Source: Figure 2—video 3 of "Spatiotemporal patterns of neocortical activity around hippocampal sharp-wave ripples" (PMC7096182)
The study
The authors image a wide area of the dorsal neocortex of mice, asleep or under urethane anaesthesia, while recording from hippocampal CA1, to relate cortical activity to sharp-wave ripples (SWRs, brief 100–250 Hz hippocampal oscillations).

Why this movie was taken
It is an example of SWR-triggered averaging with a glutamate sensor under urethane; companion movies show a voltage dye under urethane and the same sensor in head-restrained sleep. The mouse (Emx-CaMKII-Ai85) expresses iGluSnFR, a fluorescent reporter of extracellular glutamate, in excitatory cortical neurons. Top: right hemisphere from above, L lateral, P posterior, so the midline side is at left; the white dot is probably bregma (marked so in a figure of the paper). Colour is mean z-scored ΔF/F0, -0.4 (black/blue) to 1 (red/white), filtered 0.5–6 Hz. It is an average over many SWRs, not one event. Bottom: mean hippocampal LFP (blue); the red vertical line marks the current time. Imaged at 100 Hz; the clock runs from -1.00 to 1.00 s, 0 being the SWR centre. Scale bar 1 mm.

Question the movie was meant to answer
Does the glutamate signal change across the neocortex around the time of SWRs, and if so where and when?

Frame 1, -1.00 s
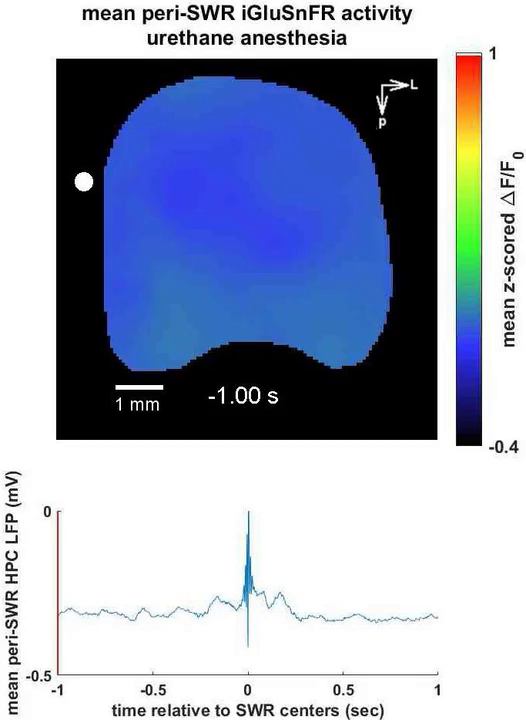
Excitatory neurons of the dorsal neocortex release glutamate onto one another, and iGluSnFR on their membranes brightens when it binds that glutamate, so the map reports local excitatory release, including input from the thalamus and distant cortex, rather than spiking itself. Under urethane, cortical networks are known to alternate slowly between active up states and silent down states. Hippocampal CA1 receives synchronous bursts from CA3 that drive its pyramidal cells and interneurons into ripples, and the output can reach neocortex through the subiculum, entorhinal and retrosplenial cortex. Cortical activity can also bias when CA1 ripples. Averaging on SWR centres asks which cortical areas change their release, and whether they do so before or after the ripple; timing alone will not prove who drives whom.

One second before the SWR, the cortex sits close to its mean: the z-score is near zero everywhere. Release is marginally higher in posterior cortex, probably visual and neighbouring retrosplenial areas, and lowest in a band through probable motor and somatosensory cortex. The averaged hippocampal LFP is also nearly flat here. This does not mean that either structure is silent; ongoing slow activity not locked to the SWR largely cancels across events, leaving a baseline.

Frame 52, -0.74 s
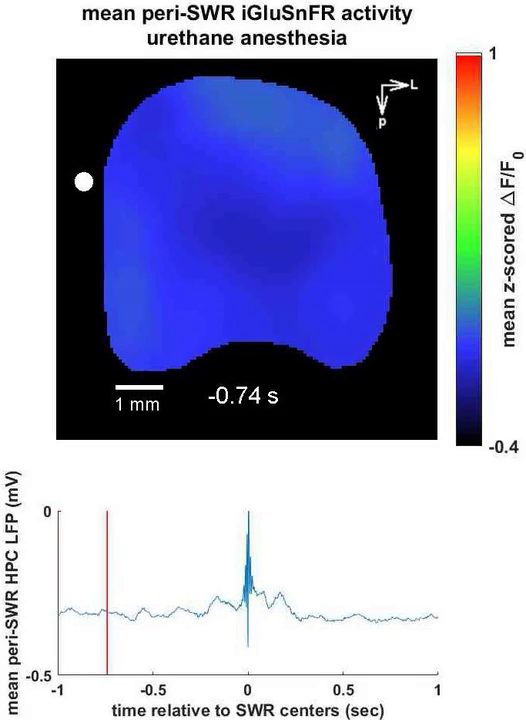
Excitatory release is drifting slightly below its mean across most of the dorsal cortex, about three quarters of a second before the ripple. Little changes until about -0.87 s. The fall then speeds up and is deepest in central cortex, probably somatosensory, where the z-score reaches roughly -0.1 to -0.15. Posterior cortex, probably visual, loses its small early lead, while a midline strip that is probably retrosplenial and the anterolateral cortex stay nearer zero.

The likely cause is that cortical networks are in a down state, with less recurrent and thalamic input, in somewhat more of the averaged events, and that this bias is weakly timed to the coming SWR. The dip is small, though: it could be slow activity that did not fully cancel, or a side lobe of the 0.5–6 Hz filter. The hippocampal LFP only wavers slightly around its baseline, so CA1 gives no sign of driving this change.

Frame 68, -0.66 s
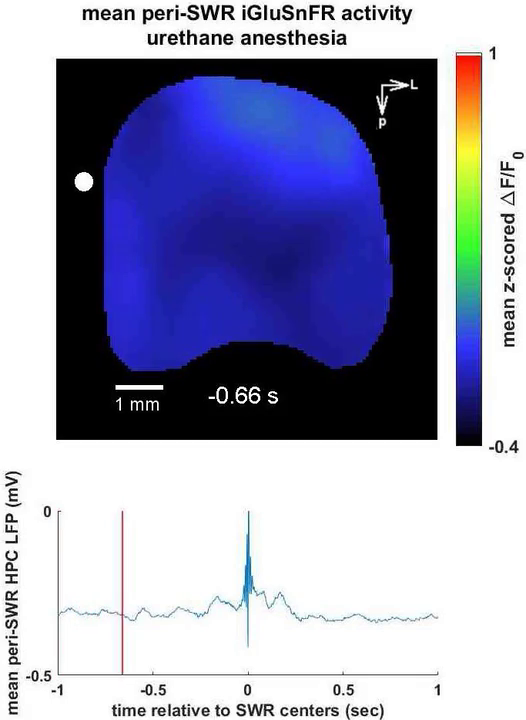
Excitatory release keeps falling across most of the dorsal cortex, and the fall is now clearly regional. Over about 80 ms, central cortex, probably somatosensory, sinks steadily to a z-score of roughly -0.2 to -0.25, and the trough spreads toward posterolateral cortex. Anteromedial cortex, probably secondary motor, also drops. The retrosplenial strip loses release too, but stays above its neighbours. Anterolateral cortex, probably motor and orofacial somatosensory, barely changes, so the contrast between it and central cortex grows.

This fits more of the averaged events being in a down state in central and posterior areas, where weaker recurrent firing and thalamic drive would release less glutamate. Sparing of anterolateral cortex argues against a uniform shutdown; its networks may enter down states at other times or less consistently. In other work iGluSnFR signals decay over about 20 to 100 ms or more (PMC7255799), so sensor decay may smooth the slope, but varied timing across events and the filtering probably shape most of it. The hippocampal LFP remains near baseline, so this dip has no matching CA1 event.

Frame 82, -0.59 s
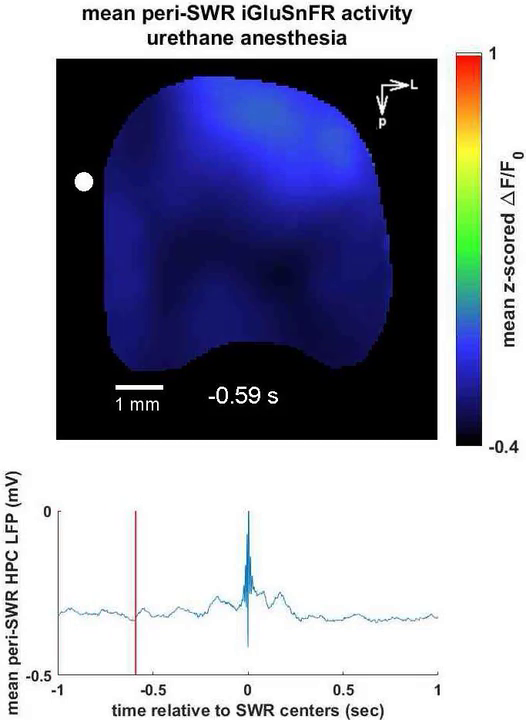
Excitatory release keeps falling everywhere except anterolateral cortex. Over these 70 ms the loss is steady, with no sign yet of levelling off. Central cortex, probably somatosensory, reaches a z-score of about -0.3 to -0.35, deepest at a focus in its posterolateral part. Its trough now forms an arch, with one limb running medially, probably through parietal cortex, and the other into posterolateral cortex. The area inside the arch, probably visual, and the retrosplenial strip also lose release but remain less depressed, as separate islands. Anteromedial cortex deepens too.

Anterolateral release stays near its mean, so the anterior–posterior split sharpens. The growing, organised dip makes incomplete cancellation a weaker explanation and better fits a down-state bias timed to the coming SWR, although a filter side lobe remains possible. The hippocampal LFP makes a slight dip here, no larger than its other baseline fluctuations, so it shows no clear CA1 counterpart.

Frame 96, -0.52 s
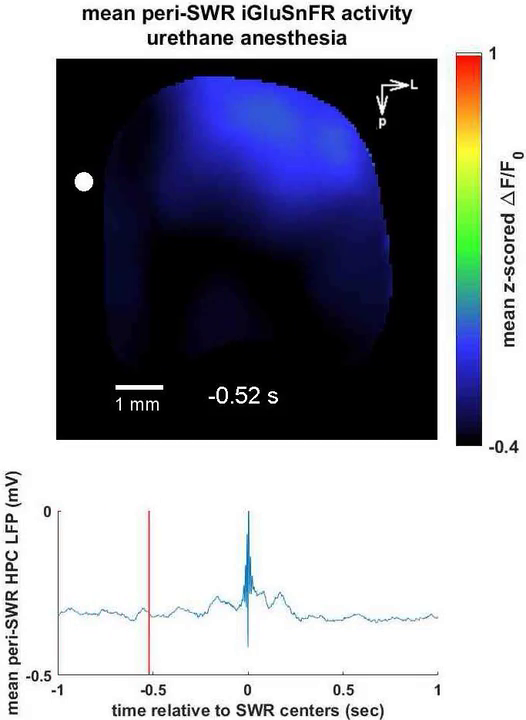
Low excitatory release now takes in almost all of posterior and medial cortex, half a second before the ripple. The arch through probable somatosensory and parietal cortex reaches the floor of the scale, -0.4, first in its posterolateral limb and then across its width by about -0.53 s; any deeper fall there is hidden. The probable visual area inside the arch and the retrosplenial strip follow to roughly -0.35, and anteromedial cortex nears the floor. These areas therefore lag or dip less, but are not exempt. Anterolateral cortex still holds near its mean.

More of the averaged events are probably in a down state together across these connected areas, with little recurrent excitation left. Anterolateral cortex may be less tightly timed to the SWR rather than continuously active. A filter side lobe should resemble an inverted map of any later peak, which later frames can test. The hippocampal LFP passes only a small baseline bump, so the dip still lacks a clear CA1 counterpart.

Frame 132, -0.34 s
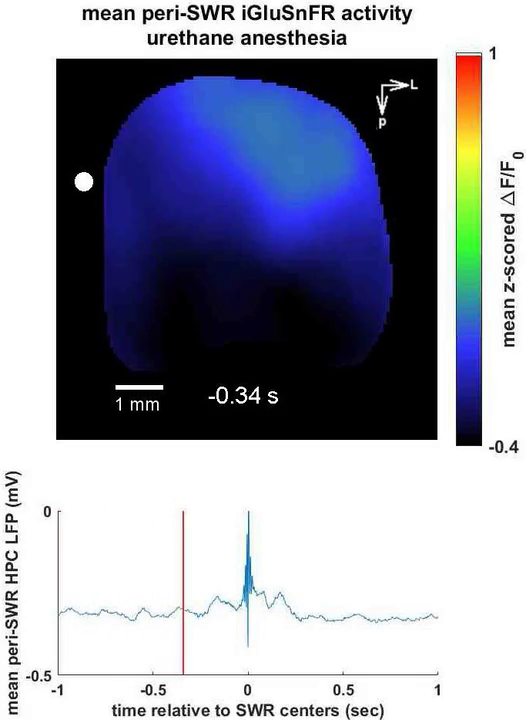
Cortical excitatory release reaches its low point and then starts to recover, still a third of a second before the ripple. Until about -0.46 s the midline strip, probable visual area and lateral cortex sink to or near the floor of the scale. Release then turns upward, slowly at first and faster after -0.40 s. The midline and anteromedial cortex recover early, while the posterior trough stays at the floor until about -0.37 s, hiding its true minimum. Two depressed patches now flank the probable visual area.

Anterolateral release edges just above its mean and extends posteriorly into probable somatosensory cortex. In more of the averaged events, networks are probably leaving the down state, as recurrent and thalamic excitation resume. The staggered recovery could reflect spread between areas or different local timing; an average cannot separate these, and filtering may shift onsets. The hippocampal LFP shows only a small baseline-sized bump, so cortical recovery begins before any clear CA1 deflection, though this does not show that cortex triggers the ripple.

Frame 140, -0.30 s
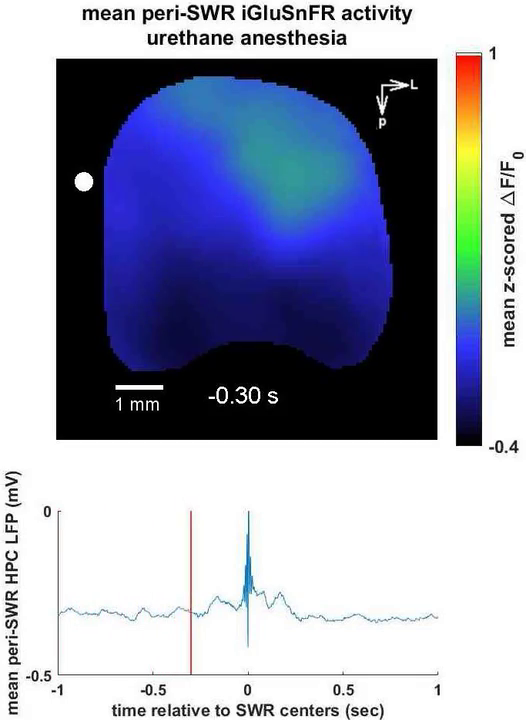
Excitatory release is now recovering across the whole dorsal cortex, but at unequal rates. Over 40 ms the midline and central cortex gain most, about 0.12 to 0.14: the midline and anteromedial cortex move from roughly -0.25 toward -0.1, and the arch from about -0.3 to below -0.15. The posterior trough lifts off the floor to about -0.3, its two depressed patches persisting faintly beside the probable visual area. A focus in probable orofacial and forelimb somatosensory cortex is highest, climbing from about 0.07 to 0.13, while the far anterolateral cortex that had held near its mean gains only about 0.02 to 0.03.

More of the averaged events are probably entering an up state, with recurrent and thalamic input rebuilding release fastest in much of the cortex that had fallen furthest. The above-mean zone extends a few tenths of a millimetre posteriorly and medially, but a rise on an existing gradient would also shift that edge, so this is not evidence of a travelling wave. The leading focus lies where the earlier dip was weakest, so the map does not yet look like the inverse of the trough. The hippocampal LFP stays at baseline.

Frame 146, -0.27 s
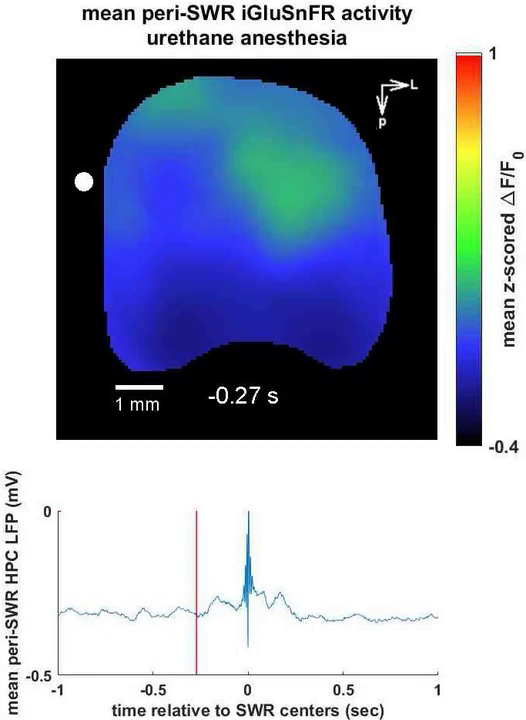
Excitatory release keeps recovering at region-specific rates as up states probably return on local schedules. Over 30 ms the midline strip just behind bregma level, probably cingulate or anterior retrosplenial, gains about 0.12 and reaches its mean, overtaking the tissue lateral to it. That neighbour, probably motor cortex bordering limb somatosensory cortex, also rises, but by only about 0.07, and is left as a low island near -0.05. The lateral focus in probable somatosensory cortex climbs a similar amount, to about 0.2. A second focus emerges at the anteromedial edge, in probable frontal or secondary motor cortex, at roughly 0.15. Posterior cortex gains about 0.1 but stays lowest, around -0.2, and its two depressed patches fade. Far anterolateral cortex barely changes.

Separate networks probably enter up states with their own timing, perhaps linked by long-range excitation or shared thalamic input. Separate foci also do not look like one front spreading through cortex, although averaging could blend different waves. The hippocampal LFP remains at baseline, so this reorganisation precedes any clear CA1 deflection.

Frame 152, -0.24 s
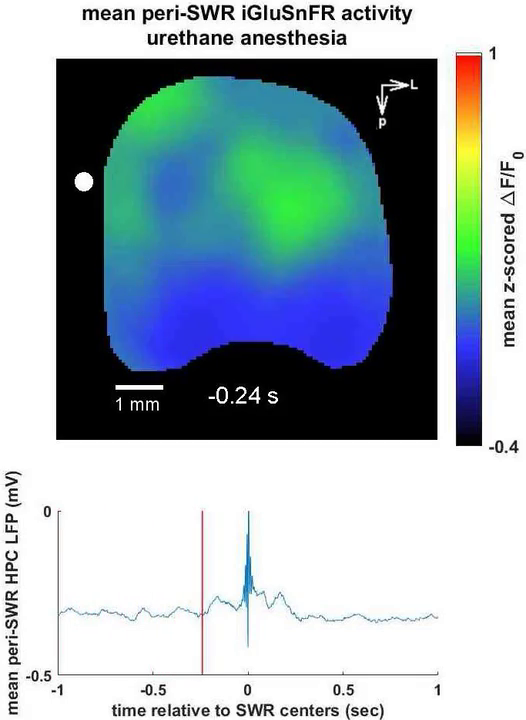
Excitatory release is building up in two networks, one lateral and one along the midline. Over 30 ms the midline strip, probably cingulate and retrosplenial, climbs by about 0.15 to well above its mean and now links the anteromedial focus to more posterior midline cortex. The anteromedial focus, probably secondary motor or frontal cortex, rises from about 0.15 to above 0.25, nearly matching the lateral focus in probable somatosensory cortex, which gains less and reaches about 0.3. Other work shows these medial areas to be strongly interconnected, so shared up-state entry is plausible.

The low island in probable motor cortex recovers to just above its mean, and posterior cortex rises to roughly -0.1 with two shallow minima left. The far anterolateral edge gains only about 0.01, so its networks take little part in this rise, consistent with having skipped the dip; they may be on a different schedule. The hippocampal LFP is still at baseline, so the medial and lateral gains come without a clear CA1 deflection on average.

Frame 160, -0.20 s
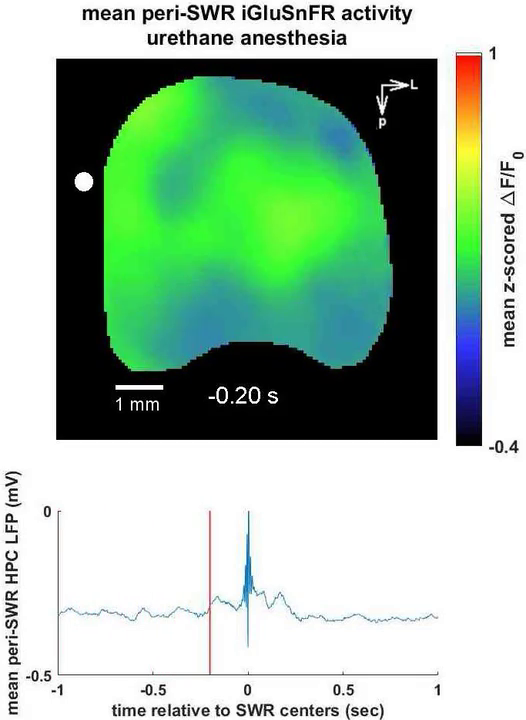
The up-state bias is now taking in nearly the whole dorsal cortex, and the lateral and midline networks are joining. Over 40 ms, lateral release in probable somatosensory cortex and the anteromedial focus reach about 0.4. The midline strip climbs to about 0.3, its gain extending back along probable retrosplenial cortex, and a bridge through probable parietal cortex links it to the lateral zone. Posterior cortex gains about as much or more, crossing its mean to roughly 0.1, perhaps as recurrent and long-range excitation recruit it late. The flanks of the probable visual area catch up with it, so the posterior minima now lie in visual cortex itself and farther laterally.

The probable motor island fills in to nearly 0.2. Anterolateral release creeps up to only about 0.1, so the area spared by the dip is now among the lowest simply because the others have overtaken it.

The hippocampal LFP begins to rise from its baseline here. Cortical input through entorhinal cortex could contribute, but so could shared brain state or volume conduction.

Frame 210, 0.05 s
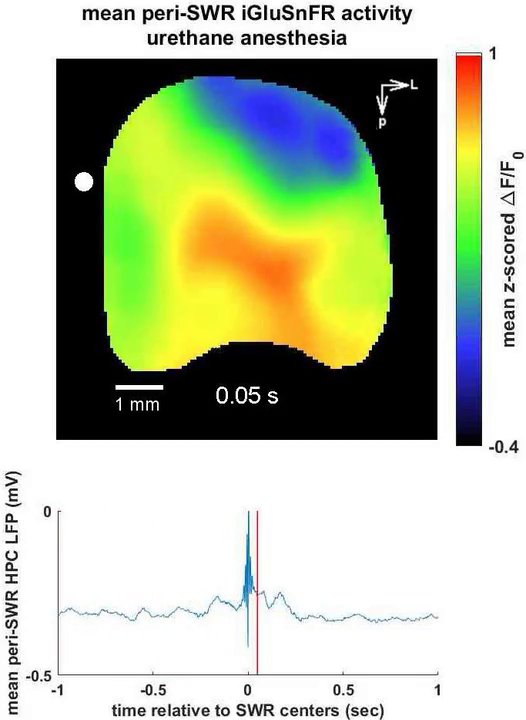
The ripple arrives when posterior and medial cortex are at, or just past, their strongest excitatory release. Areas crest in a rough front-to-back order: anterolateral cortex weakly, near 0.13 at about -0.17 s; the midline, probably cingulate and retrosplenial, and anteromedial cortex near 0.8 at -0.05 s; the parietal–somatosensory arch near 0.95 at -0.025 s; probable visual, posterolateral and motor cortex within about 15 ms of the ripple. By 0.05 s the probable retrosplenial strip has halved to about 0.4, the arch still holds about 0.85, visual cortex has lost little, and anterolateral cortex is just below its mean.

Almost all of this rise precedes the ripple centre, so CA1 ripple output is unlikely to cause it; an active cortex may instead favour ripples, or shared drive may engage both. The midline also turns down before time zero. Ripple-linked inhibition, reported in sleeping retrosplenial cortex (PMC7007963), could speed that fall but probably does not begin it, though filtering blurs the timing.

The hippocampal LFP makes a small bump near -0.16 s and sinks back before the ripple, perhaps from earlier sharp waves. The peak map closely inverts the earlier trough, as expected if the same networks alternate between down and up states, but also from a filter side lobe.

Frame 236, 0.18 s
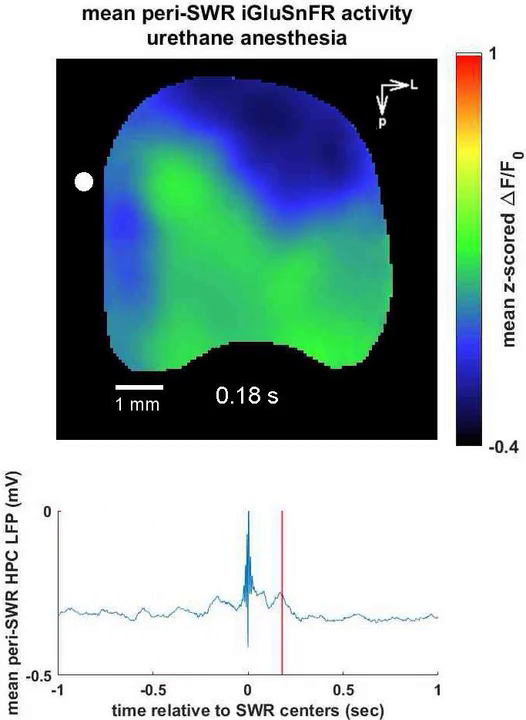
Excitatory release now falls everywhere, as up states probably end in more of the averaged events and recurrent drive collapses. The parietal–somatosensory arch loses most, from about 0.8 to 0.25, steadily over 130 ms. Probable visual cortex falls from about 0.65 to 0.2, while the probable retrosplenial strip drops to its mean or slightly below, keeping its lead over the rest of posterior cortex. Probable motor cortex near bregma level and the posterolateral edge hold the most, about 0.3. The motor patch matches the earlier low island, so its networks may both join and leave the up state late.

Anterolateral cortex sinks to almost -0.3. Its own dip makes my idea of loose SWR timing less likely; it seems locked, but out of phase with posterior cortex.

No area gains release after the ripple, so any CA1-evoked excitation is too small, too variable or too brief for the 0.5–6 Hz filter to show. The hippocampal LFP makes another small bump near 0.17 s, almost a mirror image of the one at -0.16 s, possibly because ripples often come in bursts; no cortical rise accompanies it.

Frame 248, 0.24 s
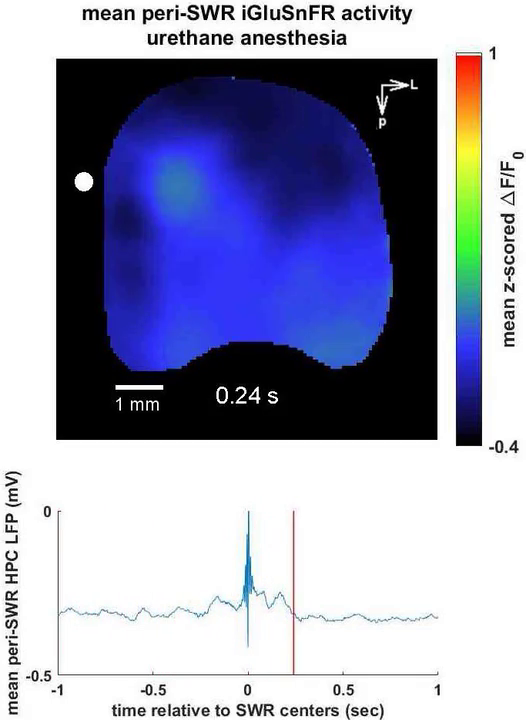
Excitatory release keeps collapsing through posterior and central cortex, so the post-ripple bias is shifting from up states toward down states. In 60 ms the probable somatosensory–parietal arch and visual cortex fall from about 0.2–0.3 to their mean or just below. The probable retrosplenial strip, already ahead, drops to roughly -0.25, with two low patches along it.

Probable motor cortex loses less, about 0.2 against 0.3 in the arch, and stays just above its mean as an isolated island, as does a patch at the posterolateral edge. Their late decline supports area-specific exit timing, probably as recurrent drive fails at different times, rather than one simultaneous shutdown; averaging cannot show whether this spreads between areas.

Anterolateral cortex changes little near -0.3, so its fall is levelling off while the others catch up. Its opposite phase is therefore shrinking into a shared low. The second hippocampal LFP bump subsides to baseline alongside the cortical fall, still without a cortical rise following it.

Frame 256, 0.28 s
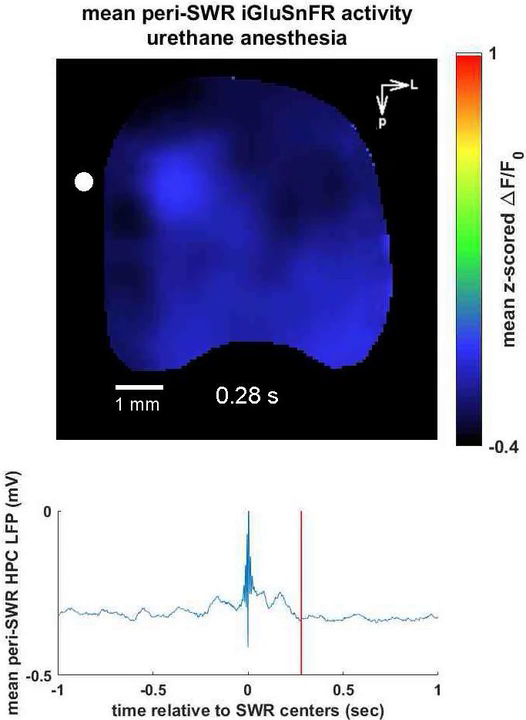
Nearly the whole dorsal cortex is now below its mean, so the bias toward down states after the ripple has become general. Over 40 ms, probable motor cortex falls from just under 0.1 to just under its mean, and the posterolateral patch does much the same. These late-holding areas lose nearly as much as their neighbours, so their lead persists as a delay rather than as sustained activity. Posterior and central cortex sink to about -0.15 to -0.2, more slowly than before, as recurrent excitation probably runs down. The probable retrosplenial strip passes -0.3, and anteromedial cortex deepens to about -0.35.

Anterolateral cortex is splitting: its outer rim rises slightly, while the low zone behind it holds or extends medially toward probable somatosensory cortex. The rim's networks may be starting to recover first, in keeping with their offset timing, but the gain is small. The hippocampal LFP settles at or slightly below baseline, so CA1 shows no event that would explain the continuing cortical fall.

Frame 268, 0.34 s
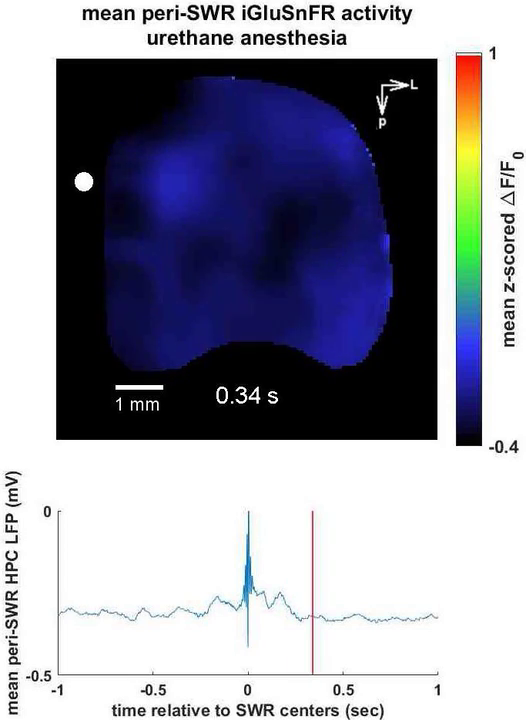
The post-ripple down-state bias is deepening where up-state release had been strongest. Over 60 ms, low release that began laterally spreads posteromedially through probable somatosensory cortex, reaching roughly -0.35, while a second, weaker low appears in probable parietal cortex. Together they partly retrace the arch of the pre-ripple trough and peak, so the same strongly coupled networks are probably falling silent again, although a filter side lobe would also repeat that pattern.

Probable motor cortex drops to about -0.15 to -0.2 but remains among the least depressed areas as an island, and posterolateral cortex also keeps its relative delay. The probable retrosplenial strip, first of the posterior areas to decline, now barely changes and may be near its low point. Anteromedial cortex reaches the floor of the scale, hiding any further loss. The anterolateral rim continues its slight rise, strengthening the case for earlier recovery there. The hippocampal LFP stays at baseline, so these regional differences have no concurrent CA1 event on average.

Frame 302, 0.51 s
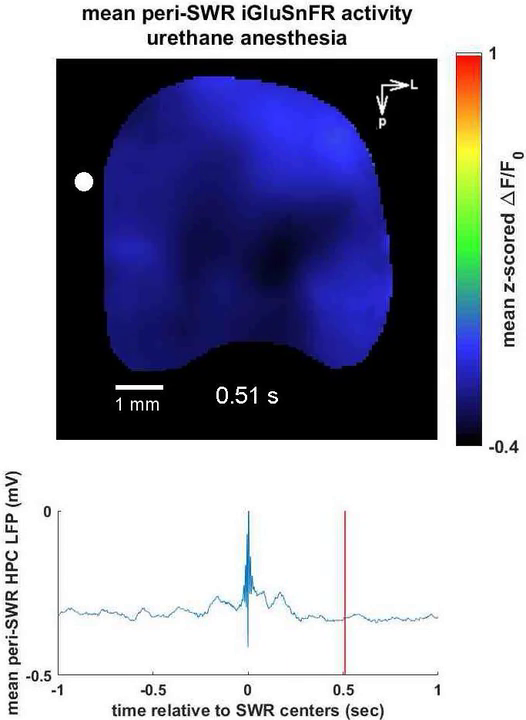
Cortex passes its second low point and begins recovering, so the post-ripple down-state bias is starting to lift. Anterolateral cortex, which dipped first, leads: it climbs throughout, faster after 0.42 s, to between -0.1 and its mean. The arch still deepens meanwhile, its probable somatosensory focus reaching the floor and its parietal low nearly so at about 0.37–0.45 s before easing slightly. Probable motor cortex keeps falling until its island dissolves. Anteromedial cortex leaves the floor only after about 0.45 s but then rises quickly to about -0.3, and a small midline focus, probably retrosplenial, recovers ahead of its surroundings.

Recurrent and thalamic drive is probably returning on area-specific schedules, with anterolateral networks keeping their phase lead. The arch's two troughs fall about 0.4 s either side of its peak, a cycle near 1 Hz that fits the known urethane slow rhythm, though a symmetric filter could produce similar lobes. The hippocampal LFP stays flat, so recovery needs no new CA1 event on average.

